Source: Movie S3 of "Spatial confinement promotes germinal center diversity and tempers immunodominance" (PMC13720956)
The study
The authors relax the confinement of GC B cells by removing Gα13 or its effector Arhgef1, and test how GC confinement affects B cell movement, clonal make-up and antigen specificity in lymph nodes.

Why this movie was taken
It is one of three control movies, to be compared with Gα13-deleted nodes. An explanted popliteal lymph node from a Gna13 fl/+ Cre-ERT2 S1pr2 Rosa26 Ai14/+ mouse was imaged by two-photon microscopy at day 19 after NP-KLH in alum immunization, with tamoxifen on days 15 and 17 to switch on tdTomato (Ai14) in GC B cells. Orange: Ai14+ cells; tight orange clusters are GCs. Green: second harmonic signal. Gray spheres mark cells tracked outside or near the GC borders, and trailing gray lines show the past 350 s of track; static or low-displacement cells were filtered out of tracking. Single panel, 65 µm stack, about 38 s between stacks, about 45 min in all. Clock in min:sec; scale bar 50 µm.

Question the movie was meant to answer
How do labelled cells outside or near the GC borders move in a control lymph node, and do any travel between GCs?

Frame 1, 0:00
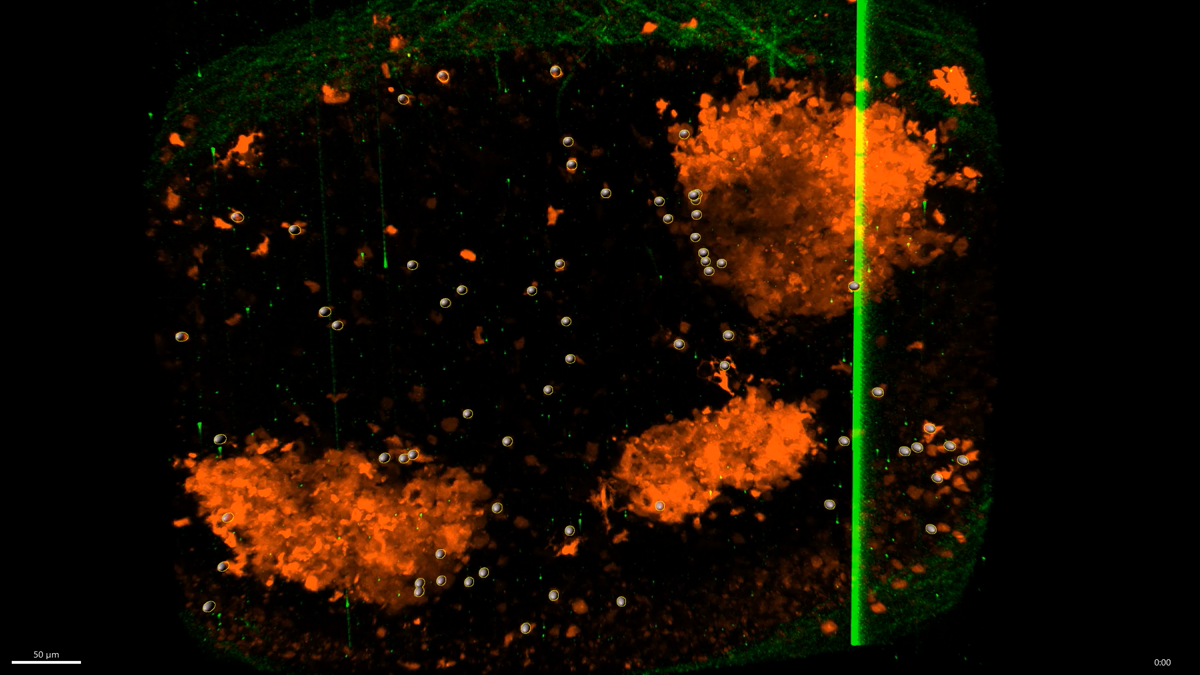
Germinal centers (GCs) are dense, self-contained clusters in which antigen-activated B cells mutate their receptors and compete for follicular dendritic cell antigen and T cell help. In other work, S1PR2 on GC B cells senses S1P, which is higher outside the GC, and signals through Gα13 and Arhgef1 to RhoA, restraining migration and keeping cells inside. This node retains one intact Gna13 allele, so it should show how much movement out of or between GCs occurs while that restraint operates.

At the start, confinement looks strong. Tamoxifen-induced tdTomato fills three compact GCs, roughly 150-220 µm across, lying beneath a collagen capsule revealed by second harmonic signal. The dark tissue between them is not empty, but presumably packed with unlabelled follicular B cells. Labelled cells are sparse there, and many tracked ones line the GC edges. The two nearest GCs are only about 50-60 µm apart, a short trip for a motile lymphocyte.

The scattered cells could be memory B cells, plasmablasts or GC B cells that slipped out. S1pr2-driven Cre can also mark follicular helper T cells, and the irregular, branched bright bodies are possibly macrophages. No tracks have accumulated yet, so movement and origin remain unknown.

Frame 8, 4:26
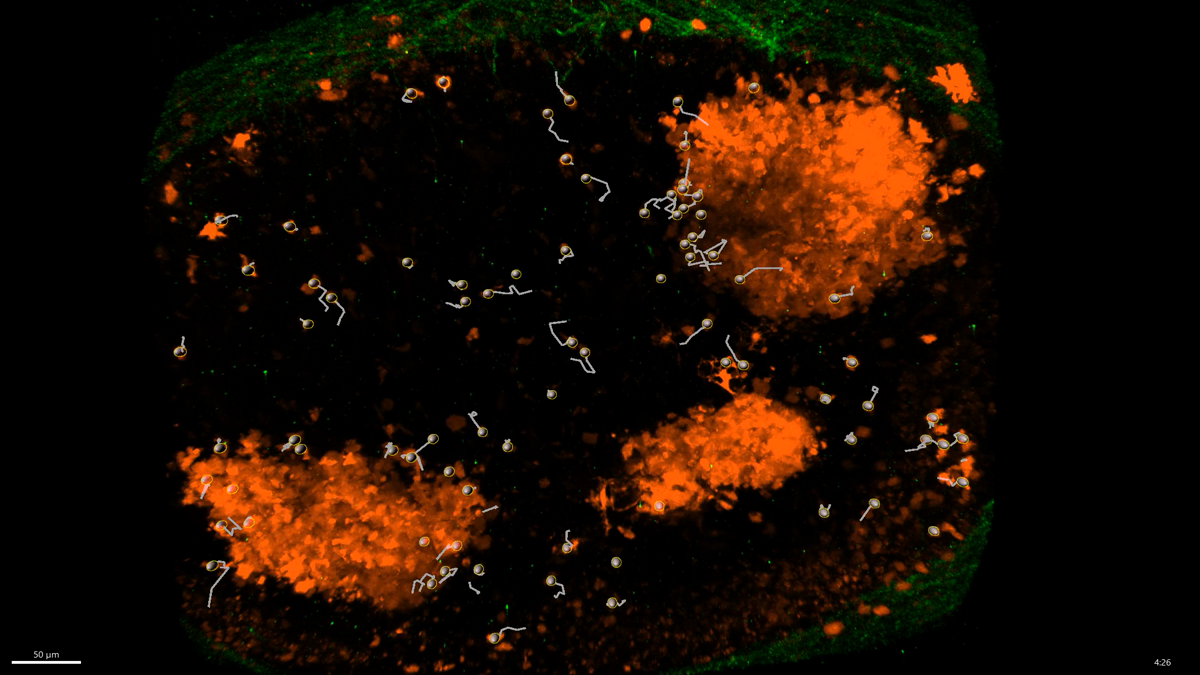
The labelled cells outside the GCs are alive and crawling, but their movement is local. Over about four and a half minutes, the faster ones cover roughly 20-35 µm along kinked paths, several µm per minute, while others barely leave their starting point. Neighbours head in different directions, as expected of amoeboid lymphocytes probably following the stromal network rather than a shared strong gradient. Because static cells were filtered out, the tracks overstate average motility.

In the gap between the two nearest GCs, one cell moves about 25 µm toward the smaller GC and another a similar distance toward the larger one; neither completes a crossing. Cells along the larger GC's edge turn and jostle, and one appears to step outward, although overlap in depth could mimic an exit. All three GCs keep their outlines, with no mass outflow, consistent with Gα13-dependent restraint. The branched body beside the smaller GC stays put, which fits a resident macrophage better than a migrating lymphocyte.

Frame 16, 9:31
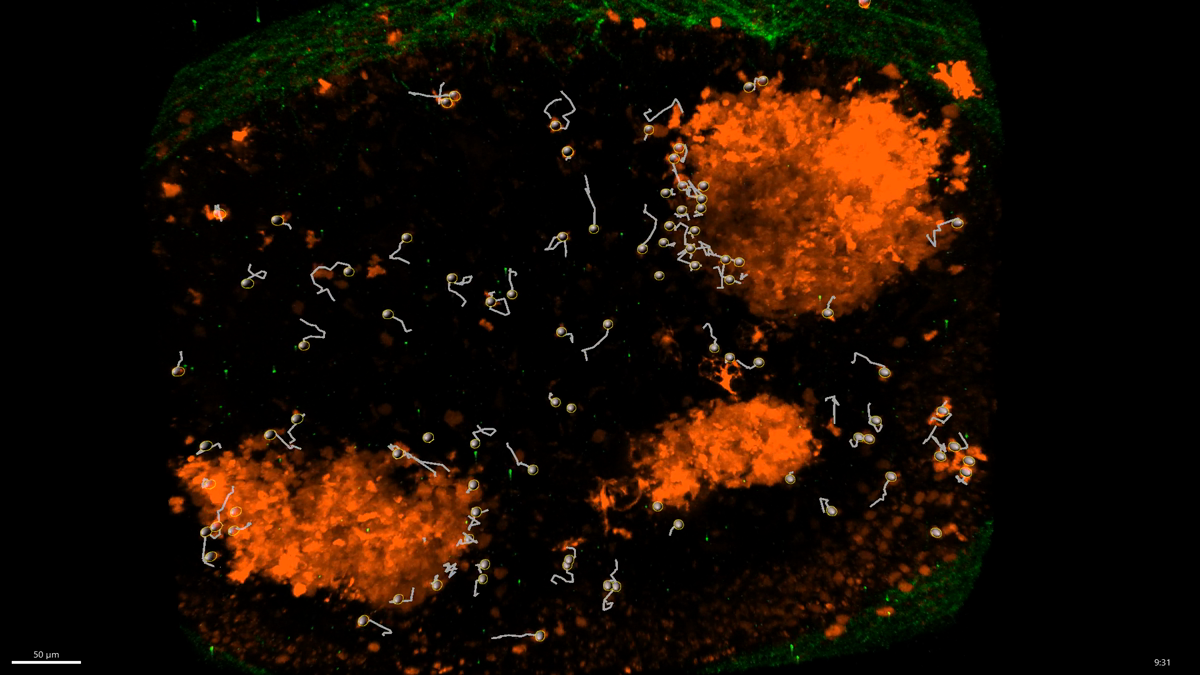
The control GCs leak a little, but the labelled cells outside still wander rather than commute. At the larger GC, the cell that began stepping outward has now gone about 25-30 µm past the corner nearest the capsule. This strengthens the case for an exit, though overlap in depth remains possible. A neighbour instead slides along that GC's border, and on the opposite side another cell moves about 25 µm outward to the rim.

In the gap, the cell that had approached the larger GC turned back before entering and now heads toward the smaller one. The other lingers beside the macrophage-like body. Such reversals suggest that a nearby GC does not strongly attract these cells. One follicular cell ran nearly straight for about 38 µm, so persistent migration is possible, but most paths bend or fold back.

No cell visibly travels between GCs. The larger and third GCs keep their outlines; the smaller one has lost about a sixth of its projected area, mainly on the side toward the third GC, without a matching stream of cells, so a slow shift of the imaged depth is more likely than dispersal. Probably, restraint from the remaining Gna13 allele limits escape, while random turning makes inter-GC transfer rare on this timescale.

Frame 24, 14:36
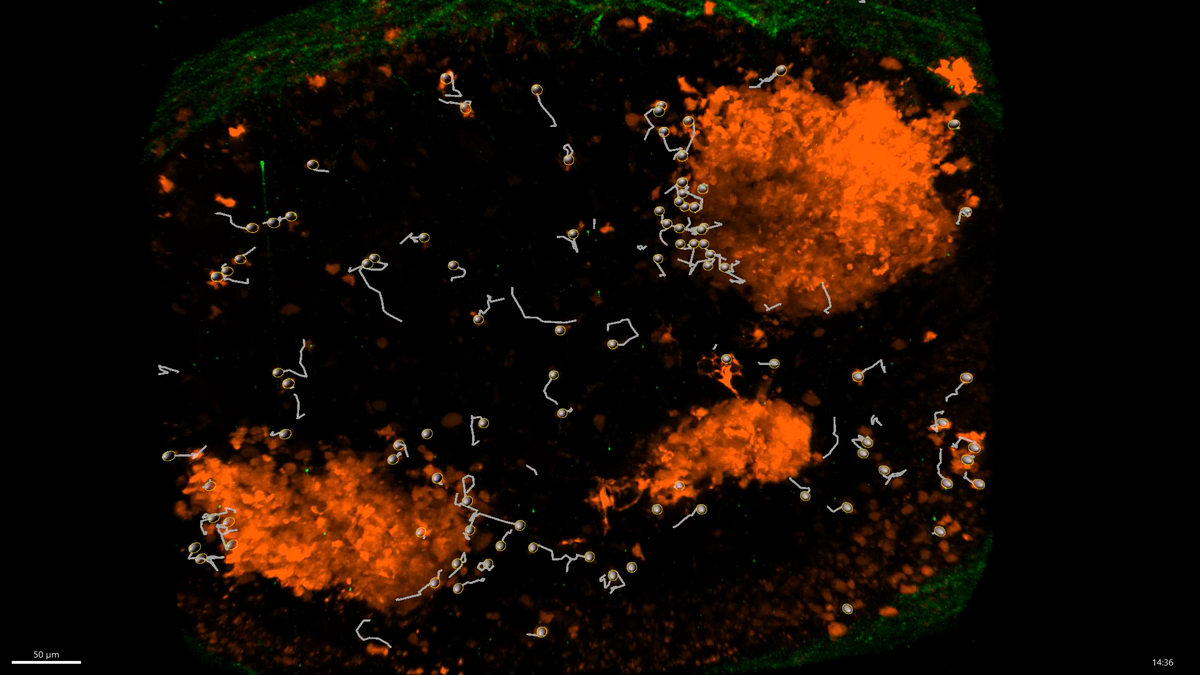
A labelled cell outside the GCs now makes contact with one. At the end of the smaller GC facing away from the third GC, it runs about 40 µm past the border, curls in, and where its track stops a labelled body touches the rim. It had been tracked only from just outside that same GC, so this is a local approach and perhaps an entry, not a transfer.

Small excursions also continue. At the third GC, one cell's track extends about 35 µm outward, roughly toward the smaller GC, and another moves about 25 µm off the opposite corner. At the larger GC's capsule-side corner, the suspected escapee's track ended at about 9:30, some 25-30 µm out. A second cell, first seen beside it, makes its own loop outside the corner and bends back toward the rim. A cell on the border facing the smaller GC moves about 20 µm inward.

In the narrow gap, the cell that had turned back from the larger GC is no longer tracked, and its companion slips only about 10 µm sideways before stalling. A follicular cell loops almost back on itself, although two other paths reach about 50 µm. Motility therefore seems sufficient for a crossing; direction probably limits it. Gα13-dependent restraint plausibly keeps departures few, but that needs the deleted node.

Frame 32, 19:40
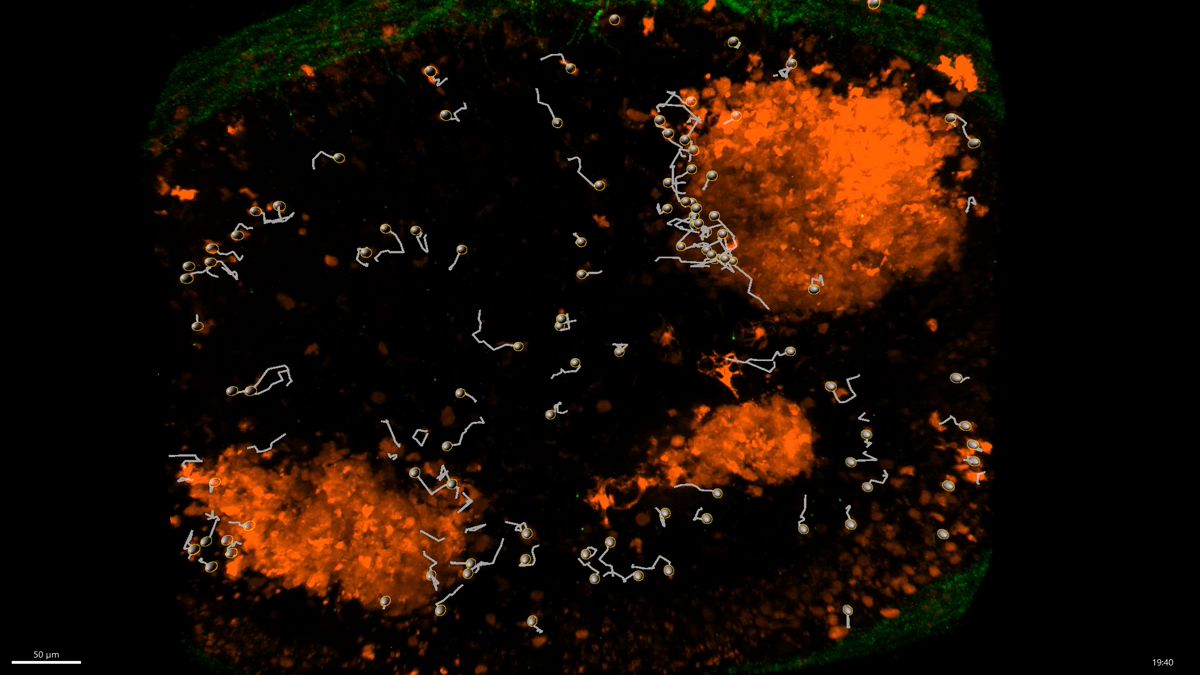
The GC border now behaves less like a wall than a track: labelled cells crawl along it more than they cross it. At the larger GC, one cell slides about 40 µm up the rim from the side facing the smaller GC, and a follicular cell moves about 30 µm to join the same crowded edge. At the capsule-side corner, the cell that had looped outside returns about 25-30 µm to the rim and then follows it. Exchange at the rim is therefore not only outward, though depth overlap could mimic entry.

In the narrow gap, a cell beside the branched body runs about 45 µm, nearly the gap's width, but parallel to both GCs, so it reaches neither. This supports direction, not speed, as the limit. The third GC's outermost cell has stalled almost where it was, weakening the idea that it was bound for the smaller GC.

No inter-GC transfer is visible. The smaller GC keeps thinning toward the third GC while the larger one fills out, which fits tissue shifting in depth better than cells dispersing. Stromal paths or local chemokines might guide the edge-following, but neither is labelled.

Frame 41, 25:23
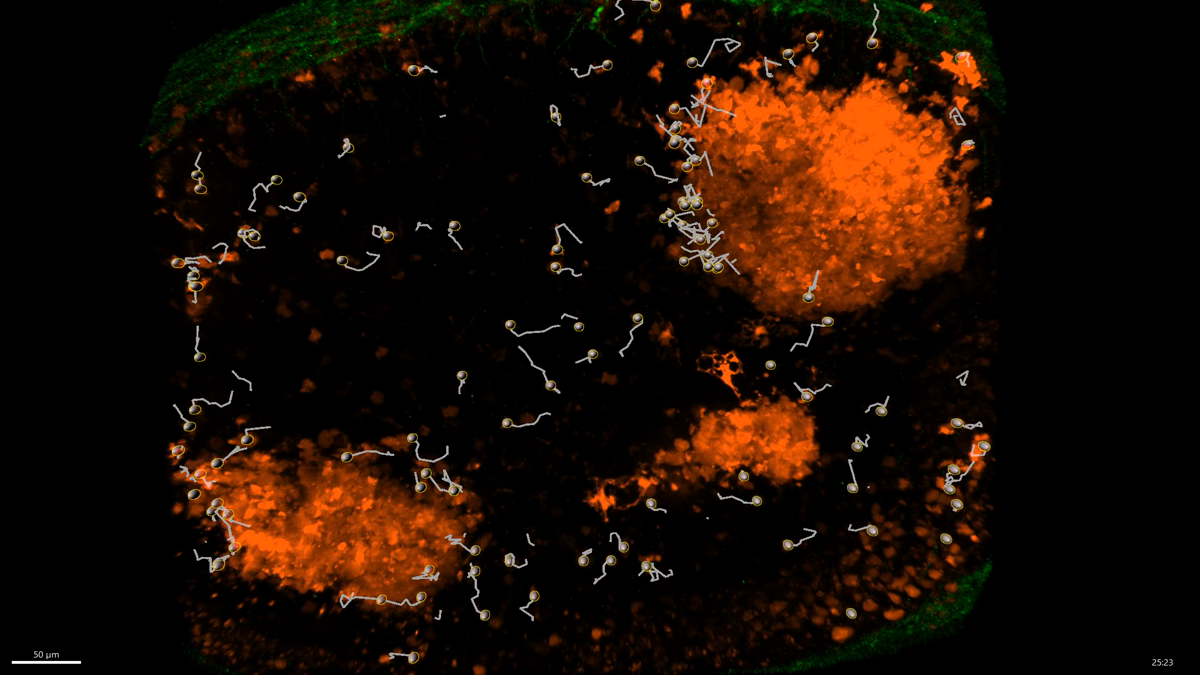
A labelled cell in the narrow gap has now reached a GC, but no cell has completed a GC-to-GC journey. After wandering in the gap since the movie's first minute, it drifts about 20 µm nearer and touches the smaller GC's border. It was already roughly 40 µm clear of the larger GC when tracking began, so its origin is unknown and this is an arrival from the follicle, not a proven transfer. In the other direction, the runner I described as staying parallel to both GCs turned and covered about 35 µm, and it now sits just outside the larger GC's border. I never saw it leave the smaller GC.

Leakage also continues: a cell on the larger GC's follicle-facing rim moves about 30 µm outward, while the crowd around it stays put.

Edge-following is not special to the large GC. A cell under the smaller GC slides another 28 µm along its border, extending its earlier run. In the follicle between the GCs, cells travel 28-36 µm on diverging headings, one toward the smaller GC, another away from it, and one toward the larger. That argues against a single dominant attractant. The low traffic still fits Gα13-dependent restraint.

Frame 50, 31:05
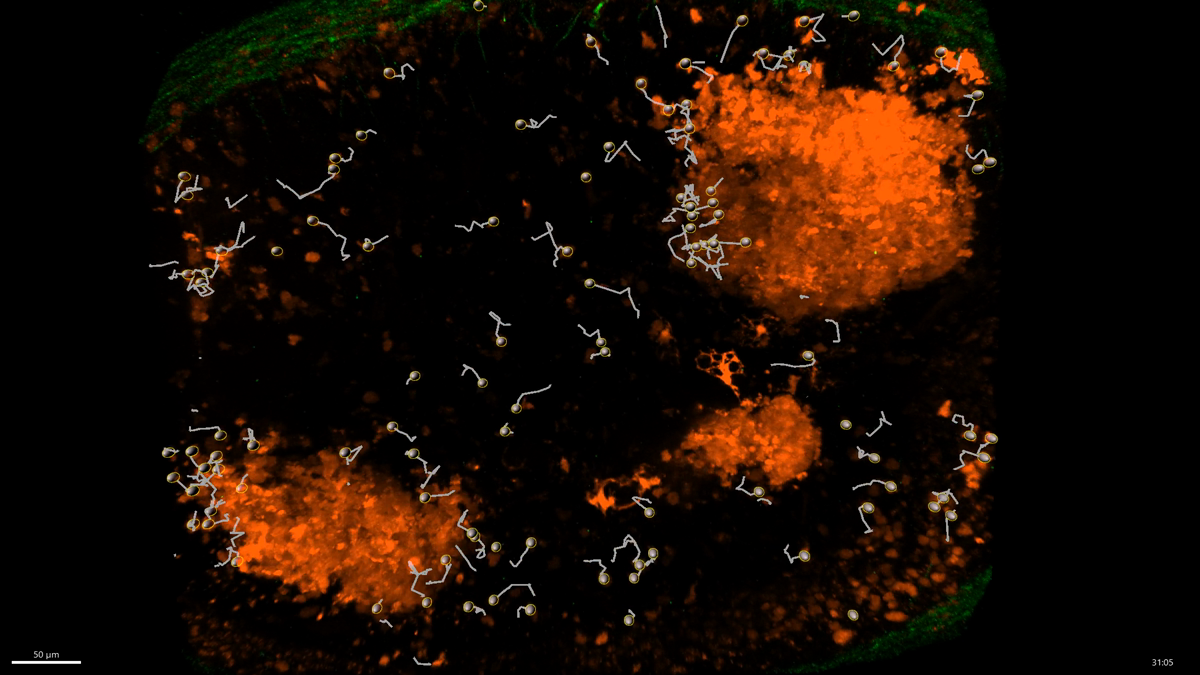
The cells outside the GCs keep turning before any trip can join two GCs. Of the follicular cells I had on diverging headings, the one aimed at the smaller GC reverses and covers about 30 µm toward the third GC. The one aimed at the larger GC swings away by about 43 µm, and the third nearly stalls. That fits persistence lasting only minutes, not homing.

In the narrow gap, the cell beside the larger GC lingers for about three minutes without entering, then its track bends about 15 µm back into the gap. At the smaller GC, the cell that had touched the border loses its marker there and seems to merge with the rim. At about 30 minutes an untracked labelled cell pulls out of the same side of that border into the gap; whether it is the same cell cannot be told. Another cell runs about 30 µm parallel to both GCs.

Leakage is real but slow. The recent leaver from the larger GC's rim pauses, then continues to roughly 50 µm from the border, and a neighbour moves about 30 µm outward. Another cell goes about 25 µm inward in projection. Restraint probably limits net loss without sealing the border.

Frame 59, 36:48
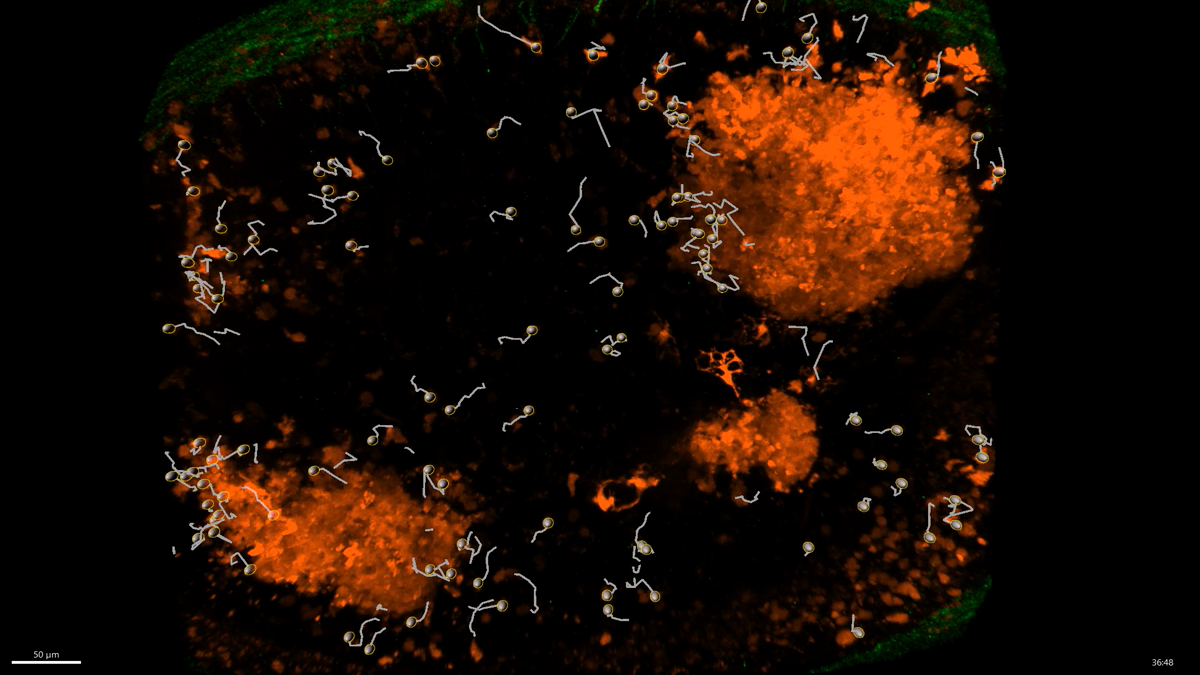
The narrow gap now gives the clearest sign that cells can nearly cross between GCs yet still not complete a transfer. The cell that had lingered beside the larger GC runs on roughly 35-40 µm to within about 15-20 µm of the smaller GC, ending at a faint, finely branched structure that was there before it arrived. The other runner, which had kept parallel to both GCs, turns about 25 µm toward the larger GC's border. Both markers drop out before visible entry. Opposite headings in one gap again argue against a single dominant attractant. The untracked cell that pulled out of the smaller GC also goes nowhere far: it shuttles within about 15 µm of that border.

Border exchange stays modest. Near the larger GC's capsule-side corner, one cell slips inward, then doubles back within minutes. At the third GC, a cell moves about 30 µm outward from the lower rim, away from the other GCs. Follicular runs of about 50 µm confirm adequate motility.

The irregular body between the smaller and third GCs stays in place around a void already enclosed earlier; its outer spikes fade, leaving a cleaner ring. It is probably a phagocyte withdrawing processes or shifting out of the imaged depth.

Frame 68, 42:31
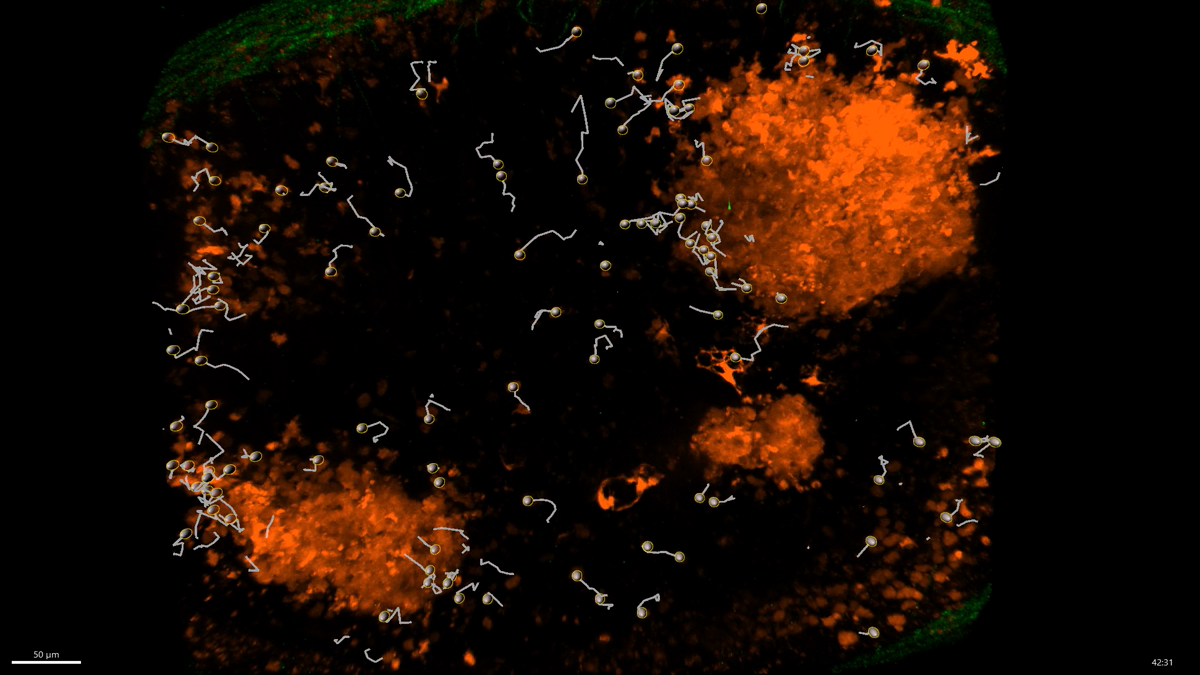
Even the cell with the best chance of joining two GCs runs out of persistence. In the narrow gap, the runner last followed near the larger GC's border skirts it, then turns and runs a net distance of roughly 40-45 µm toward the smaller GC, ending beside the branched body and still about 30 µm short. Where the other runner's track ended, a star-shaped labelled body now stays put close to the smaller GC. Because faint processes marked that spot before the runner came, a resident phagocyte is more likely than the runner itself arrested, though the runner's fate remains unknown.

Leakage continues at the larger GC. At its capsule-side corner two cells move about 25-30 µm outward, to roughly 50 µm from the rim, and on the follicle-facing rim a cell already outside extends its excursion by a similar distance. A follicular cell doubles back with a run of about 60 µm, so speed is still not limiting.

After 42 minutes, no inter-GC transfer is visible, consistent with Gα13-dependent restraint. The smaller GC shows only about half its starting area, but with the capsule signal fading too, drift in depth is the likelier cause. Rare or slow transfers, or ones outside the imaged depth, could have been missed; only the deleted node can test the cause.

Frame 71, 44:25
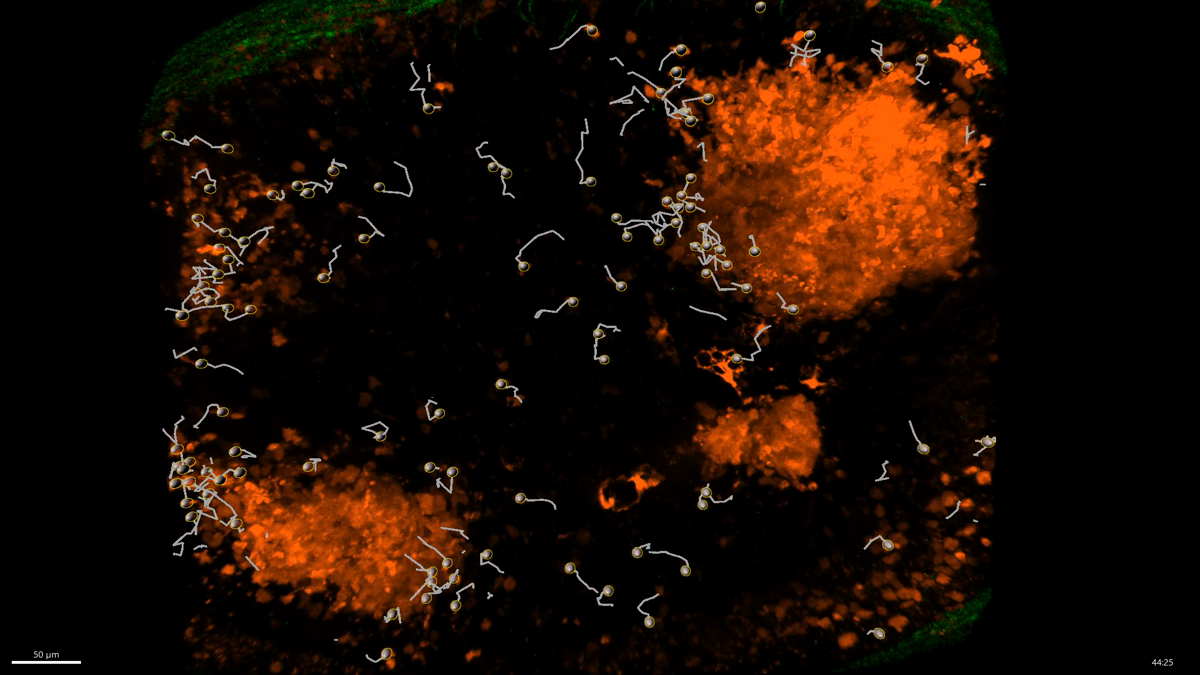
The last two minutes add no transfer between GCs, and the likeliest candidate stalls. In the narrow gap, the runner that had turned toward the smaller GC stays beside the branched body throughout, its older trail shortening behind it. It may have paused to probe that cell or the stroma around it, but a pause this short cannot distinguish contact from ordinary stop-and-go motility.

At the larger GC's capsule-side corner, the two outward-moving cells make little further progress before their tracks end, so departure there also lacks persistence. A neighbour steps about 14 µm toward the GC within one interval, then holds at the rim. In the follicle, cells still make moves of about 15 µm on differing headings, so the stall is local rather than a loss of tissue viability.

All three GCs end as discrete clusters, though the smaller one shows less than half its starting area, probably because the tissue has shifted in depth. With one Gna13 allele intact, this node shows modest border exchange and wandering without a visible GC-to-GC journey in about 45 minutes; whether Gα13 is the cause requires comparison with deleted nodes.

